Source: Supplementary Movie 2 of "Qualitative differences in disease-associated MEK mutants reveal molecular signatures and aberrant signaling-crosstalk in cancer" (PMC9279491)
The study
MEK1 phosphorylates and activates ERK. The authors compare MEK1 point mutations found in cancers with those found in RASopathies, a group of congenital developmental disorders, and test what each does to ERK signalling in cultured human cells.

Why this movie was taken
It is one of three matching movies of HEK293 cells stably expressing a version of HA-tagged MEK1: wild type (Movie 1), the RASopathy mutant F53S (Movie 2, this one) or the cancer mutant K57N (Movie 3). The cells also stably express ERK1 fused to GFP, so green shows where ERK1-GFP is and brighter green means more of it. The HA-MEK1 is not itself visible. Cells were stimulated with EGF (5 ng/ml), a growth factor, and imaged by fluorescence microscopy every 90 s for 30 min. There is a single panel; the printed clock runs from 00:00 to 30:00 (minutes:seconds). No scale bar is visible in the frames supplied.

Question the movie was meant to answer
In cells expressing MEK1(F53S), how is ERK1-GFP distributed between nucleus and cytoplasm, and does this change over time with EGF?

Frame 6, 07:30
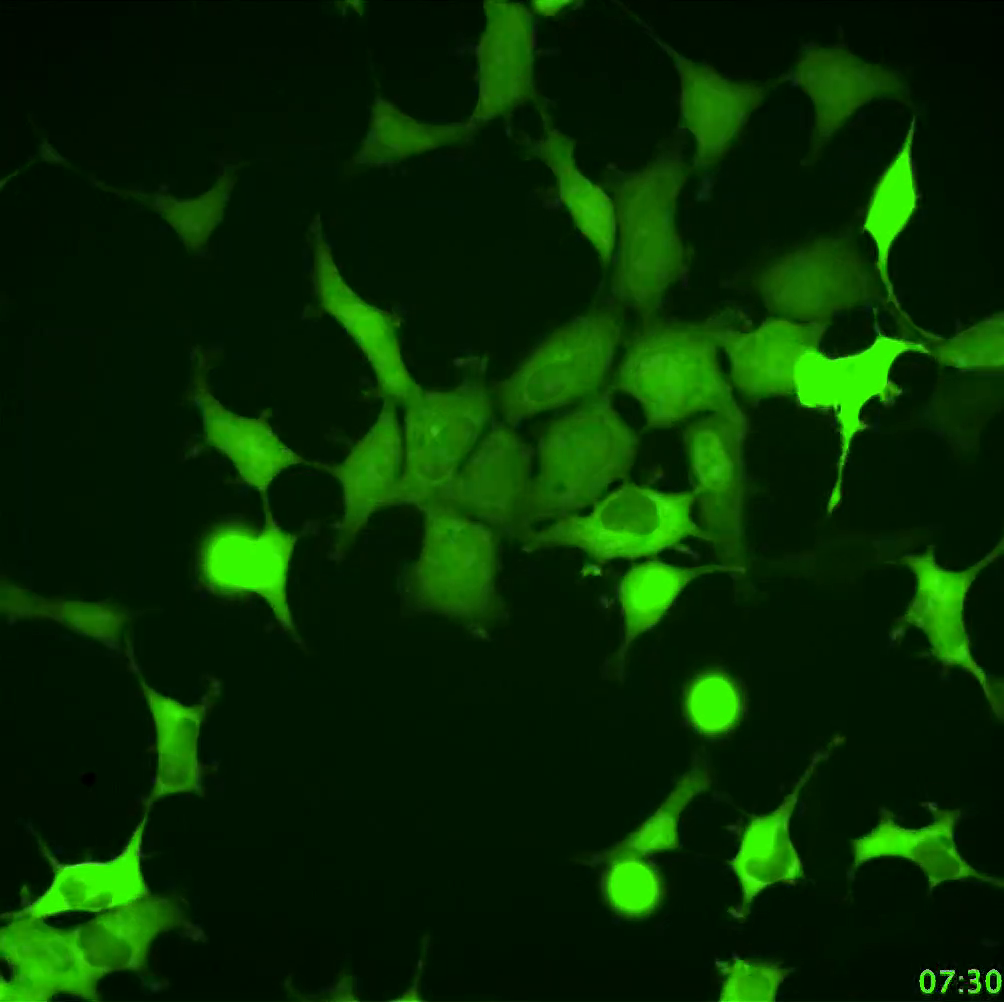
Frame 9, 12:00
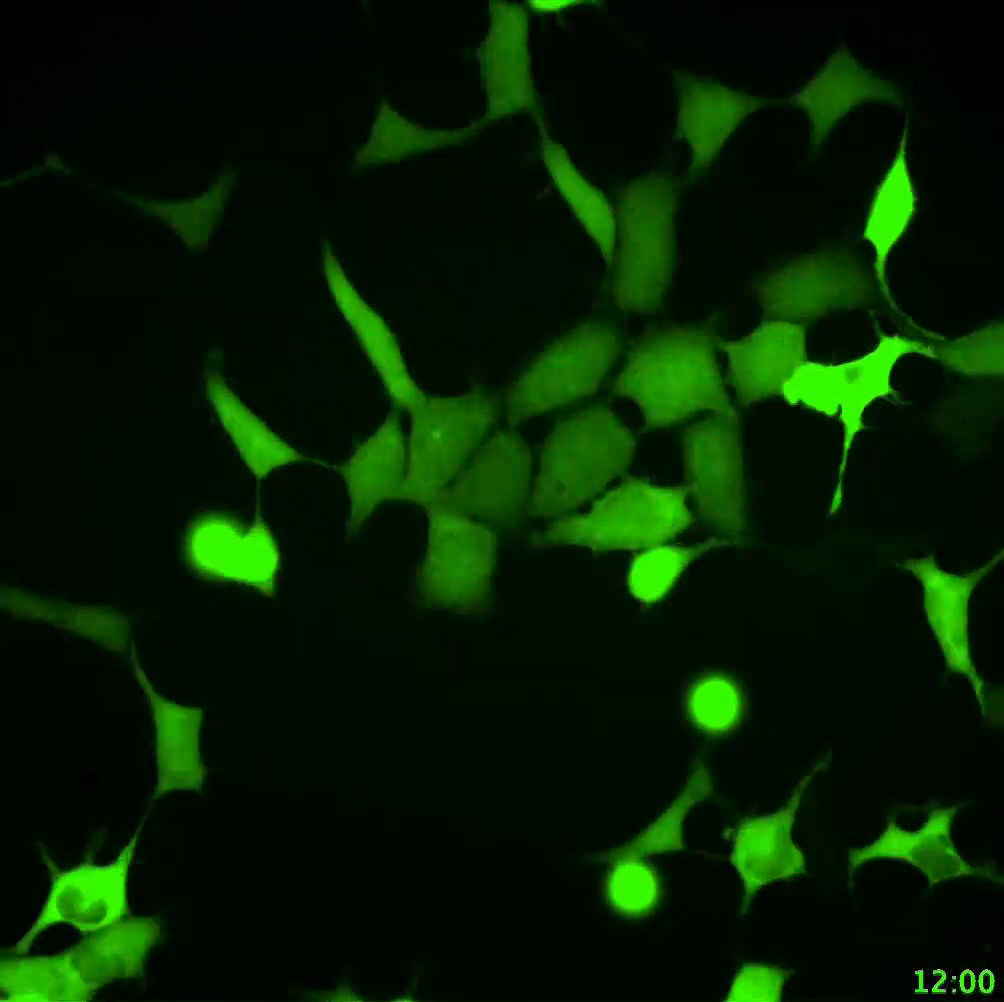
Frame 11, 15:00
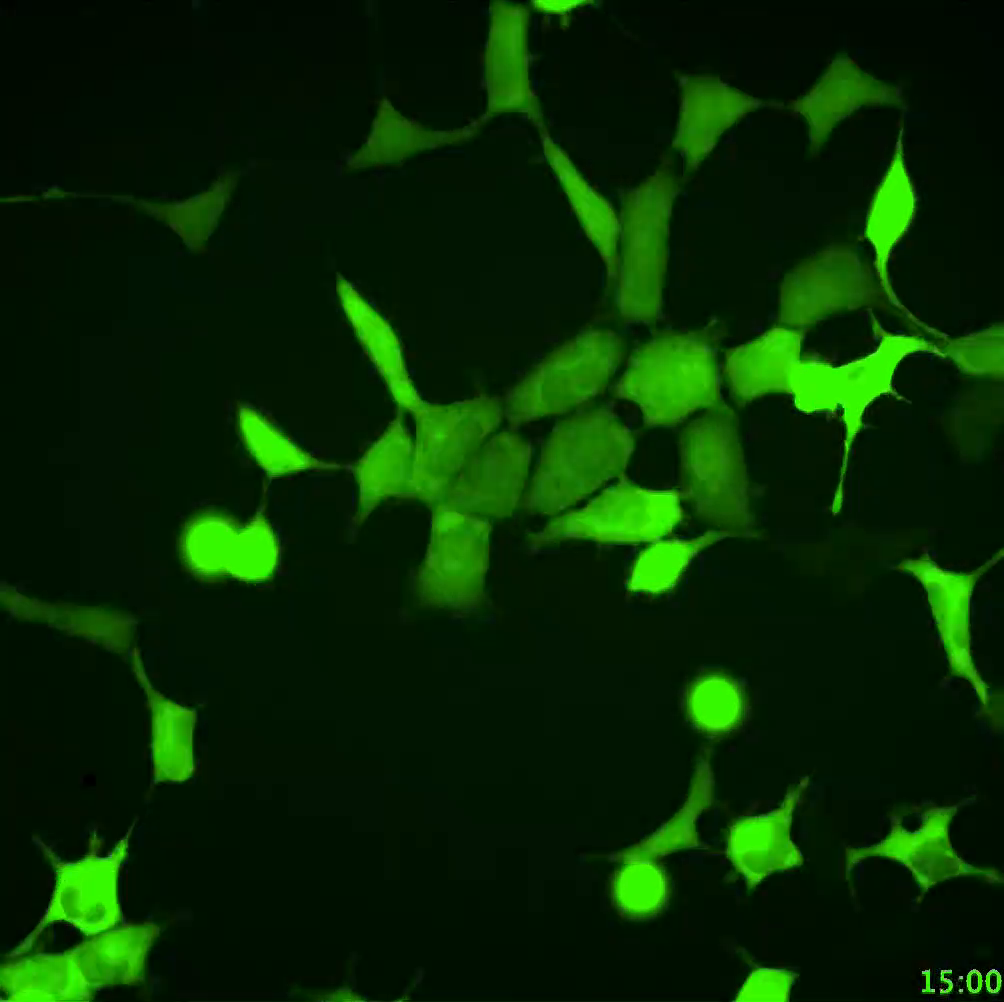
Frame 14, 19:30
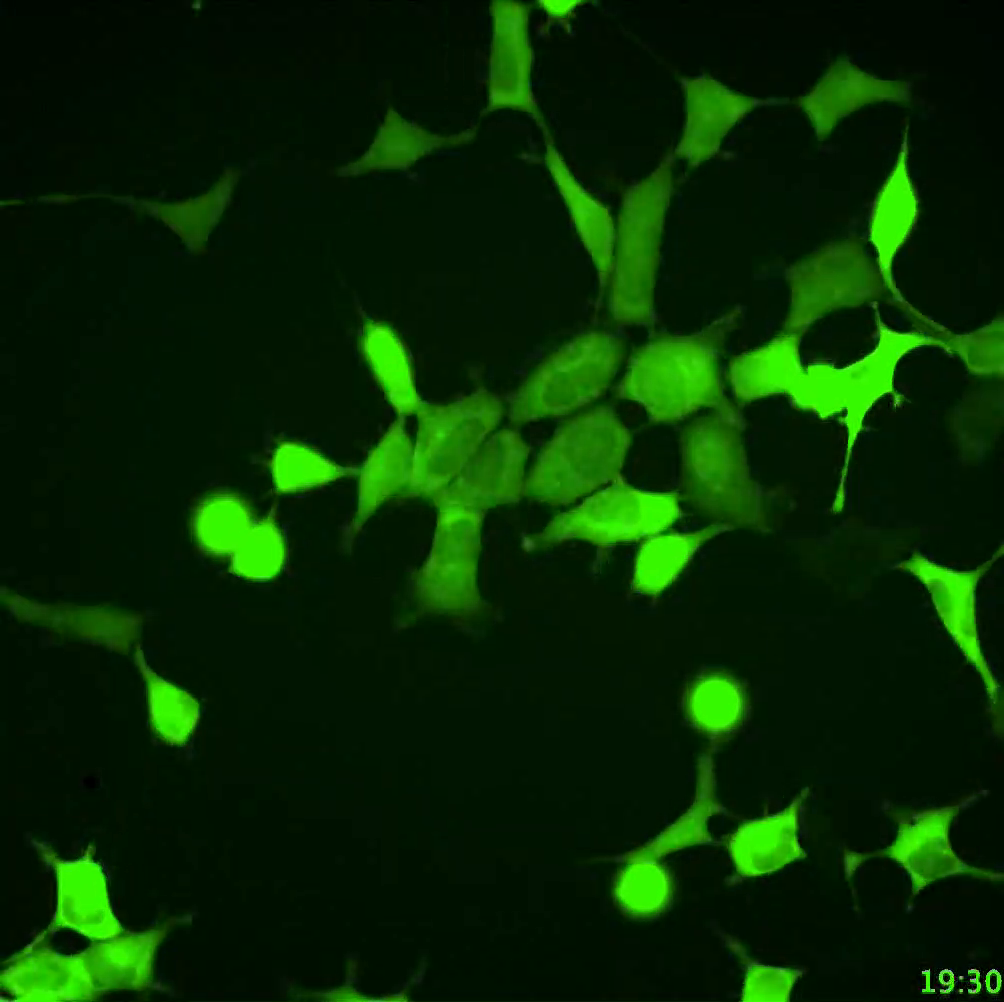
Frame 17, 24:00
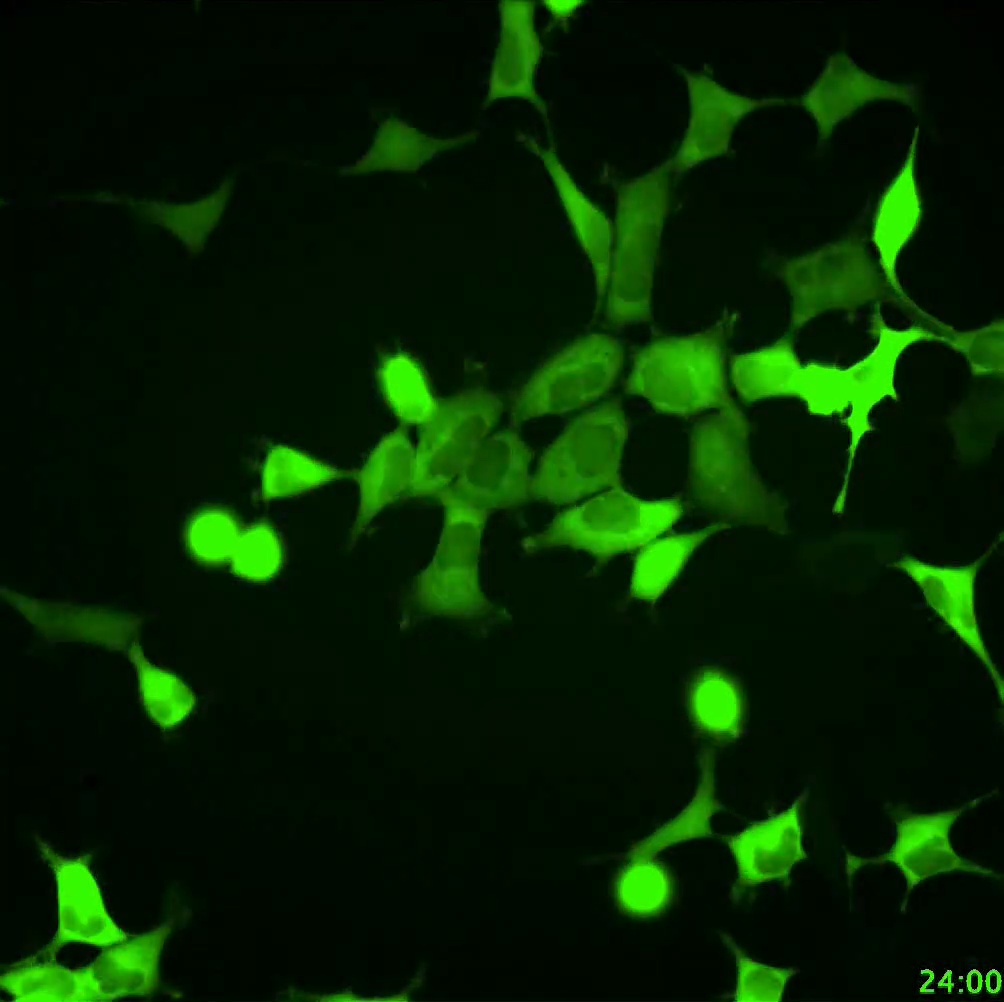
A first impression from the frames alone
Interior cells release ERK1 later and recapture it earlier than free-edged cells, so ERK1 stays nuclear for less time inside the cluster. Seen: at 06:00 the spindle cell, its left neighbour and most upper cells have filled nuclei, while the upper oval, centre-left and large oval interior cells are still sharply dark; these fill by 07:30. On the way back the order reverses: interior nuclei are faintly outlined by 15:00-19:30, while many outer cells stay near-even to 24:00 or later. Late on and early off is what a weaker stimulus or signal per cell would give, not a simple delay. Established: contact and density can limit EGF receptor access and signalling. Inference: neighbours reduce the EGF signal reaching each cell's MEK. The top-edge cell, which returns early, is a counterexample, and thickening of outer cells may hide their return.

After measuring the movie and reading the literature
Crowding alone does not set ERK timing
After growth factor, crowded cells inside one cluster took ERK into the nucleus slightly later and lost it sooner than most free cells above and beside them, but of 11 loosely placed cells in the same picture 4 filled earlier, 2 at the same time and 5 later than the cluster, so crowding is not shown to be the cause.

When EGF switches on the pathway, ERK enters the nucleus and then returns to the cytoplasm. The first reader saw cells inside the central cluster fill late and empty early, and proposed that neighbours weaken the EGF signal.

The tests against that cause come first. Of 11 loosely placed cells, 4 filled before the interior median, 2 with it and 5 after; 8 left later and 3 earlier. Local crowding predicts nothing across 26 cells (rho -0.04 for filling, -0.09 for exit). In Movie 1, crowded wild-type cells were not late, though that field has no large cluster. Movie 3 starts with filled nuclei and cannot test it.

The contrast is real for the cells that were named. At 06:00 the spindle cell, its left neighbour and the top cells had filled, while the upper oval, centre-left and large oval nuclei were dark. Mean nuclear stay was 6.3 frames in 5 interior cells and 10.8 in 11 other upper cells. There are exceptions: two interior cells rose more than three outer ones. The reader's comparison left out the free cells at the right, left and bottom, which filled at frames 7-9 or never.

What remains is that late filling goes with early exit (-0.75 in the upper 16 cells; -0.79 in the 24 that filled). Response strength varying between cells would give this, but that is inference, and Movie 1 does not show the link (-0.24, p=0.40).

Why cells differ is unresolved. The lower half of the field responds later, and filling is weaker lower down in Movie 1 too, which would fit uneven EGF. But within either half of Movie 2, height does not predict timing, and lower cells in Movie 1 do not decline sooner. Crowding also keeps some support: in the upper 16 cells density relates to stay with height held (-0.68). Exit there was scored by eye, not blind, and rounding can hide a nucleus: the spindle window lost over two thirds of its footprint, the cluster about a tenth.

The source paper plots population means only; I found nothing on crowding, position or EGF addition. The nearest opened work already shows variable ERK-GFP translocation between cells, edge v bulk EGFR differences, and a density effect of opposite sign. This is one unreplicated local contrast whose proposed cause is not supported.

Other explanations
Causes of the difference between cells (uneven EGF, 30%, is above):

1. Crowding lowers the EGF signal (first reader): about 20%. For: upper 16, density v exit and stay -0.68 with y held; y 330-480 band exit -0.68 (n=10, p=0.03). Against: 5 of 11 loosely placed cells filled later than the interior median; density rho near 0 in 26 cells; lower 10 exit 0.25 (p=0.49); Movie 1 no effect or opposite sign; one cluster.

2. Shape and wide-field thickness hide exit in free upper cells: about 20% as the main cause of the exit contrast. For: window footprint frame 4 to 20, spindle 7453 to 2061 px, left neighbour 7577 to 5134, cluster 69549 to 63347 (windows are fixed, so movement also contributes). Against: does not explain filling order at 06:00; top and top right shrink only about 20% and are still late.

3. ERK1-GFP or MEK mutant level per cell: about 20%. For: GFP v fill 0.58; bright BLbright and BR1 fill poorly. Against: 0.05 with y and density held; BR2 never fills at moderate GFP. HA-MEK1 per cell is invisible, so untested.

4. Chance clustering of unlike cells: about 10%. Neighbours are not independent, so p values are optimistic; a step between halves is what patches of related cells could give.

5. Display scaling, bleaching, frame faults: very unlikely. Background varies, but the same-frame, background-subtracted ratio differs between cells.

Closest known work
Nearest opened: PMC3774369. Same: cell-to-cell variability of nuclear ERK2-GFP and ppERK after EGF. Differs: fixed HeLa cells; no neighbour analysis in the passages read.

PMC4023404 (opened). Same: live ERK translocation; a lower PDGF dose gives a muted nuclear peak. Differs: fibroblasts, PDGF, no density analysis in the passages read.

PMC6764804 (opened). Same: edge v bulk differences in EGFR localization and signalling. Differs: keratinocytes, PLCgamma1, 4 h, mainly immobilized EGF.

PMC4227184 (opened). Same: density alters EGFR response. Differs: confluent H292 cells respond MORE, the opposite sign.

PMC8548211: abstract opening only, ERK waves by EGFR ligands; context.

Left as new: only an unreplicated local contrast, 5 interior v 11 other upper cells in one F53S field.

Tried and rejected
My first reading, that timing follows a top-to-bottom EGF gradient, was weakened on rechecking: y has no relation to filling within the lower 10 cells (0.09) and a weak one within the upper 16 (0.36), and Movie 1 does not exit earlier lower down. Automatic segmentation at frame 4 failed in several cells. Half-times from a check were rejected where patches slid off moving cells; the 06:00/04:30 ratio was used instead. Movie 1 r8/r5 has the same patch-drift weakness. Density radii of 50-150 px gave the same null over all cells; x showed no relation. The never-filled cells were given equal fill and exit frames, so the tests were repeated without them. A check failed on syntax and was rerun as a check.

